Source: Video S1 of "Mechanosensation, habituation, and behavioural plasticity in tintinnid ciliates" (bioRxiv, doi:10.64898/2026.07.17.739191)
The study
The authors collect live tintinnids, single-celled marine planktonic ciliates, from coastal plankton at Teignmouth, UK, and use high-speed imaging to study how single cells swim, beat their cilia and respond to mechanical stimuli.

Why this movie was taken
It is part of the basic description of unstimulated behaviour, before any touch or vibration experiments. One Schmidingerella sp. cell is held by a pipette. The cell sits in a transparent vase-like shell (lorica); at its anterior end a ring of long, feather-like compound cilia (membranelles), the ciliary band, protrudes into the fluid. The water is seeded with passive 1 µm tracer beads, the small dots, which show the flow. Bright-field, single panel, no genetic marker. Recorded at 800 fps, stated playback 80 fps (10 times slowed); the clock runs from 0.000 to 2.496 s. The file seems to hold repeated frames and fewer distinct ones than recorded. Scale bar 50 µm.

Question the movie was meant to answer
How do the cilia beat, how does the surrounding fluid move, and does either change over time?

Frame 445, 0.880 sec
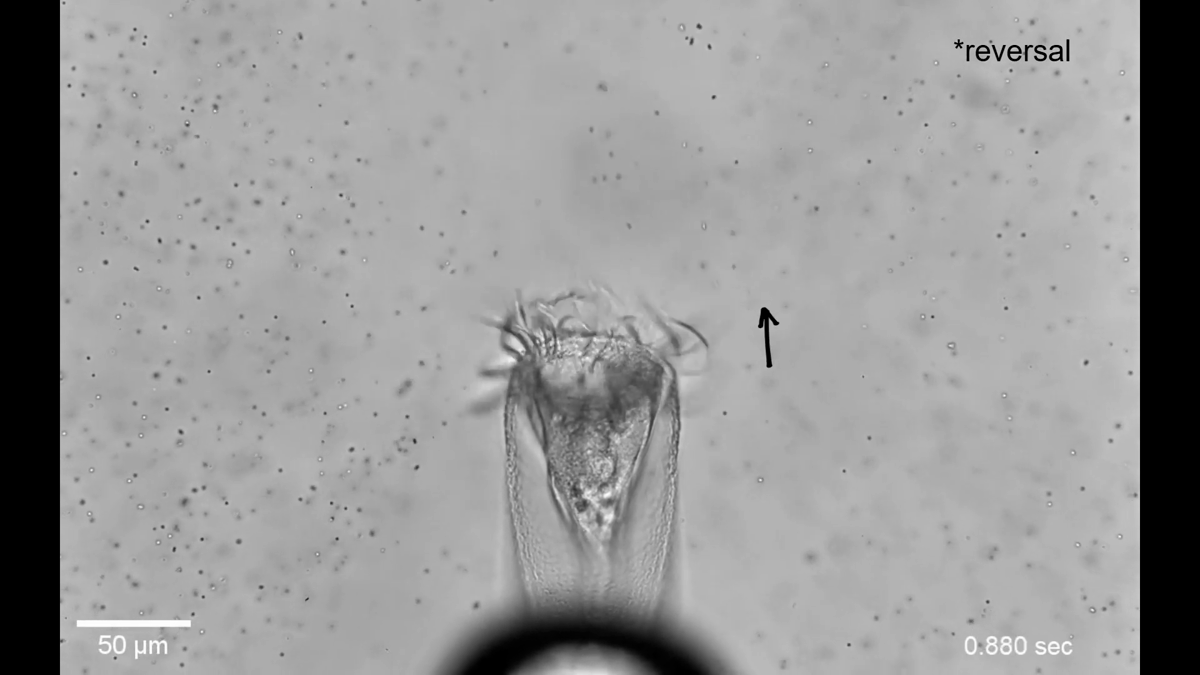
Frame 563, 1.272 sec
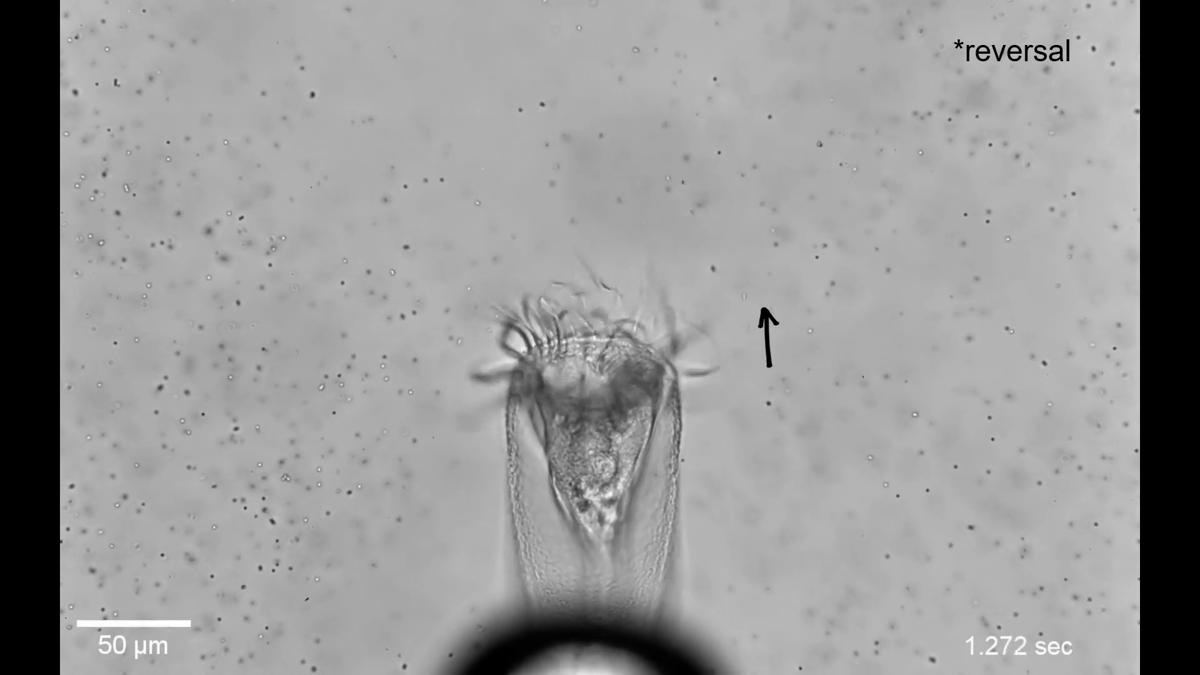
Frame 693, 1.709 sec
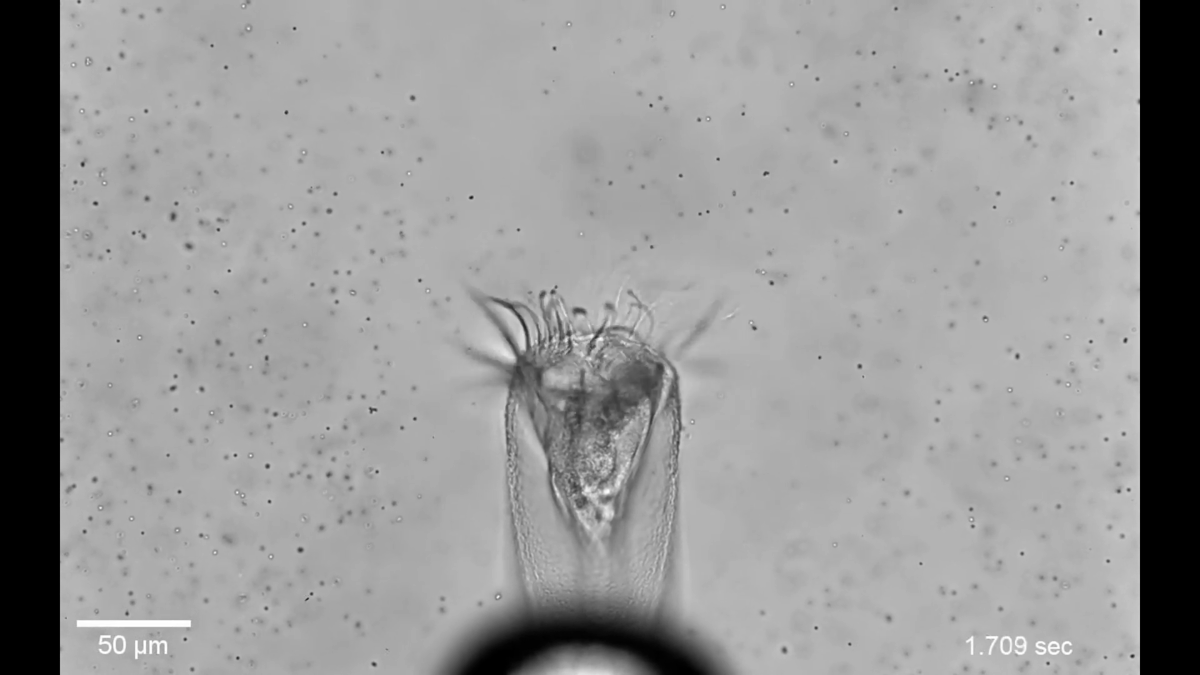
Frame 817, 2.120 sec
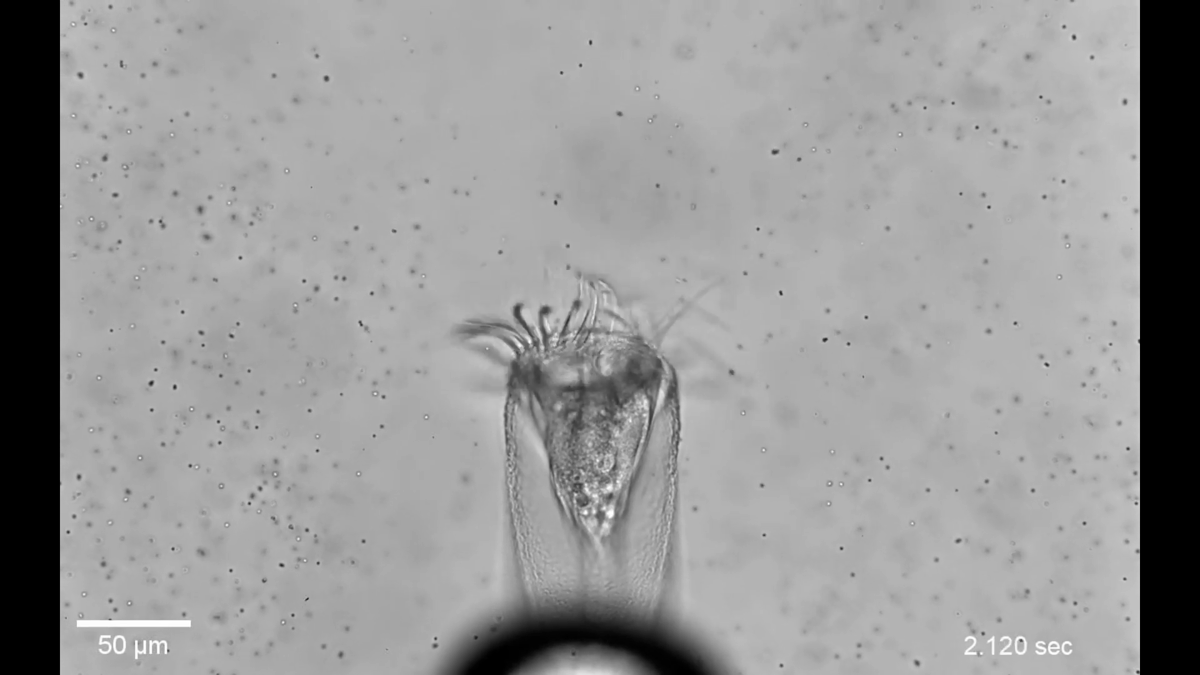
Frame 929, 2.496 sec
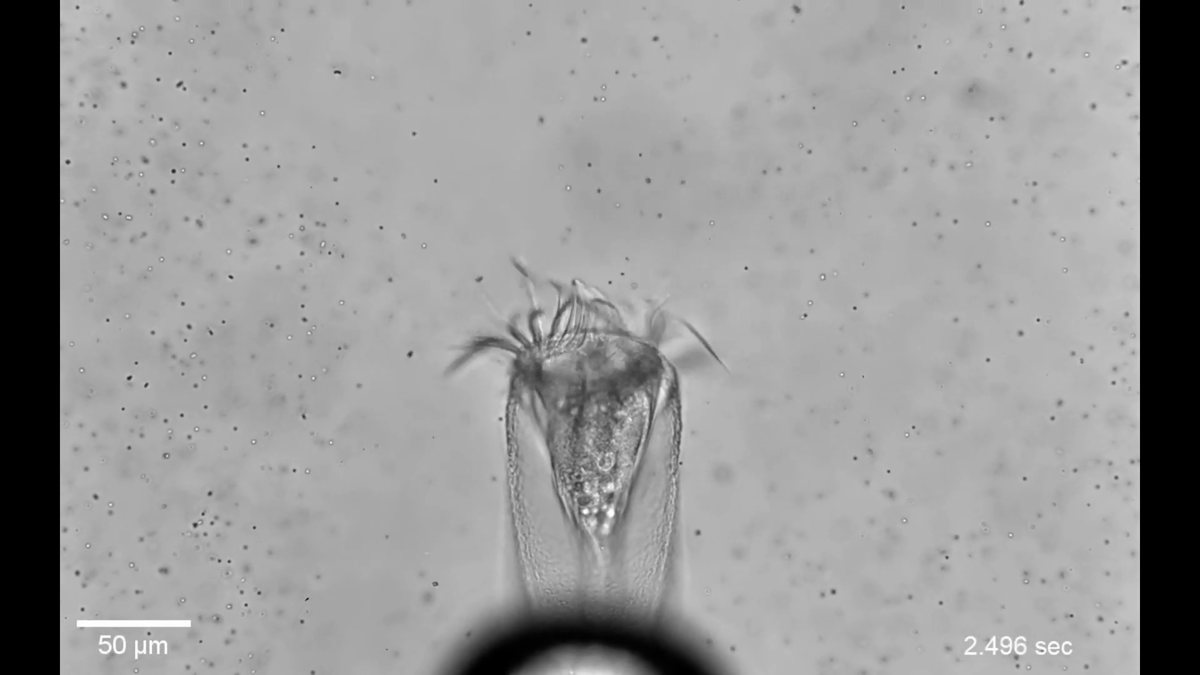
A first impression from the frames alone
Reversal starts in a beat or two but unwinds over about a second, passing through a state of beating without net pumping. Seen: the anterior flow flips within about 50 ms near 0.65 s. The outward jet then decays smoothly, stalls near 1.5-1.55 s while the membranelles keep beating at 36-37 per second, and backward pumping rebuilds until about 2.5 s. In the kymograph, bead tracks turn sharply at onset but flatten and bend back slowly afterward. Established: at this scale the flow follows the cilia almost at once, so the slow return must lie in the stroke. In Paramecium, renormalisation is known to be slower than reversal onset. Inference: the beat plane may rotate continuously from anterior-directed, through roughly tangential, to backward. In that case the stall is not idle: the band may drive swirl around the axis, and a free cell might spin or hover in place. The alternative is a mixture, with some membranelles still reversed and others already forward, cancelling each other.

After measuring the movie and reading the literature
Tintinnid current flips fast, recovers slowly and unevenly
In one recorded reversal of one single-celled plankton, the water current flipped on all sides almost together, but on the way back different sides returned at moments about 0.1 s apart and full forward pumping took up to a second more, although the cilia never stopped beating.

A tintinnid pumps water backward with a ring of membranelles and backs off by briefly reversing them. The reader saw a reversal that starts fast and unwinds slowly, through a moment of beating without pumping. That is confirmed for the one reversal in this movie. What the strokes do in that moment could not be tested: four frames per beat gave no single-membranelle direction, the swirl test was uncalibrated, and there is one flow recovery in one view.

Seen: flow crossed zero at onset at 0.636-0.647 s in 6 of 6 outlying regions. The return was slower. Axial flow passed from -563 um/s at 1.38 s through zero near 1.53 s and was still building after 1.8 s, while beating stayed at 35-37 Hz. Viscous coupling takes hundredths of a second and drift at the null was small, so the slow part belongs to the cell.

Two corrections. The outflow holds a plateau to about 1.4 s before it falls. And the stall is not one state: axial flow nulls near 1.53 s, flanks between about 1.55 and 1.65 s, upper regions near 1.68 s, with one flank still reversed beside a quiet one. The reversed ciliary pattern cleared earlier on the right, 1.47 against 1.62 s.

Against a simple left-right sequence: upper regions null together, direct lower-flank crossings show no delay, the ciliary intervals touch, and Video S3 shows no clear order. Against a pure mixture of two strokes: mid-recovery patterns are poorly explained by the two end states, and membranelles look straighter and splayed. Graded, out-of-step recovery through an intermediate stroke fits best, at about 0.5; uniform rotation remains possible.

The cell outline also changes with the reversal and relaxes only by about 2.4 s. At the flow null its anterior is still about 0.9 in the reversed form, so it does not set the null, though its lorica control was noisy. A slow tail follows 3 of 3 touches of one cell in Video S3.

Much is not new. Fig. 1G plots the asymmetric kinetics and the zero crossing at near-resting frequency, without comment in the Results passage read; Figs 2 and 3 plot waveform recovery. In Paramecium, asynchronous return after synchronous reversal was measured by PIV in 9 cells and linked to turning. What remains is a possible tintinnid version. Axial-view imaging at 800 fps with beads over several recoveries would decide it.

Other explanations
1. Uniform rotation of all strokes through tangential (the reader's preferred idea), 0.25. For: at 1.48-1.62 s membranelles look straighter and splayed on both sides, unlike either end state, and the unexplained part of the amplitude map rises then. Against: a uniform change should null all regions together, and axial, flank and upper regions do not. Swirl was not detected (above cell, 1.53-1.65 s: dark beads +10+/-15, bright -9+/-23 um/s), but bead depth was uncalibrated and bright spots may be halos, so this excludes nothing.
2. Body or peristome shape change drives the flow change, 0.12. For: onset of both is nearly simultaneous, and body relaxation from 1.7 to 2.4 s parallels the rebuilding. Against: at the flow null the anterior body is still about 0.9 in its reversed form. It may still slow the rebuilding.
3. Amplitude loss only, 0.08. For: right-side modulation falls after 1.35 s. Against: that fall is toward its normal level, left and top modulation do not fall, and the sign of flow is region-specific.
4. Fluid inertia, drift or video artefact, 0.05. Momentum crosses 100-250 um in 0.01-0.06 s; drift at the stall is small.

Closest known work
PMC9946239 (opened in passages): Paramecium action potential with PIV. Same: flow homogeneous during reversal, then cilia revert asynchronously, with a swirling pattern; posterior lags anterior by 26 ms (s.d. 29) in 9 cells; its model includes a zero-translation, spinning phase that turns the cell. Differs: somatic cilia over the whole body, evoked by current, shorter lag.
PMC8208649 (opened in passages): review covering the asynchronous ciliary pattern in Paramecium reorientation.
PMC7384128 (not opened): Schmidingerella oral ultrastructure, no dynamics in the abstract.
Tintinnid search found no paper on reversal kinetics; the Favella recordings cited by the source (its ref. 52) were not read.
Left as new: only the spread of return times in a tintinnid band (1 recovery) and the slow body-outline tail (1 spontaneous event, plus 3 touches of 1 cell).

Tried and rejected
Ensemble cross-correlation of bead images failed near the axis (jumps of +/-900 um/s); replaced by three-frame bead tracking, which has gaps at high speed. Bead-focus swirl test uncalibrated, inconclusive. Polar sweep-direction measure gave inconsistent signs within one state. Folded set for 1.30-1.42 s ill-conditioned. Lorica-wall control for the body measure was too noisy, and itself rose during the reversal, so small movement of the whole lorica or passing beads cannot be ruled out as a contribution to the body signal. Right-side frequency dip to 34 Hz near 1.28 s not pursued. S3: window blurs onset, the probe may deform the body while touching, and the deep-body signal does not fully return between touches, so only the slow tail is used. S2: the ciliary pattern had not returned to its earlier form by the end (0.5-0.9 left), so it gives no recovery time.

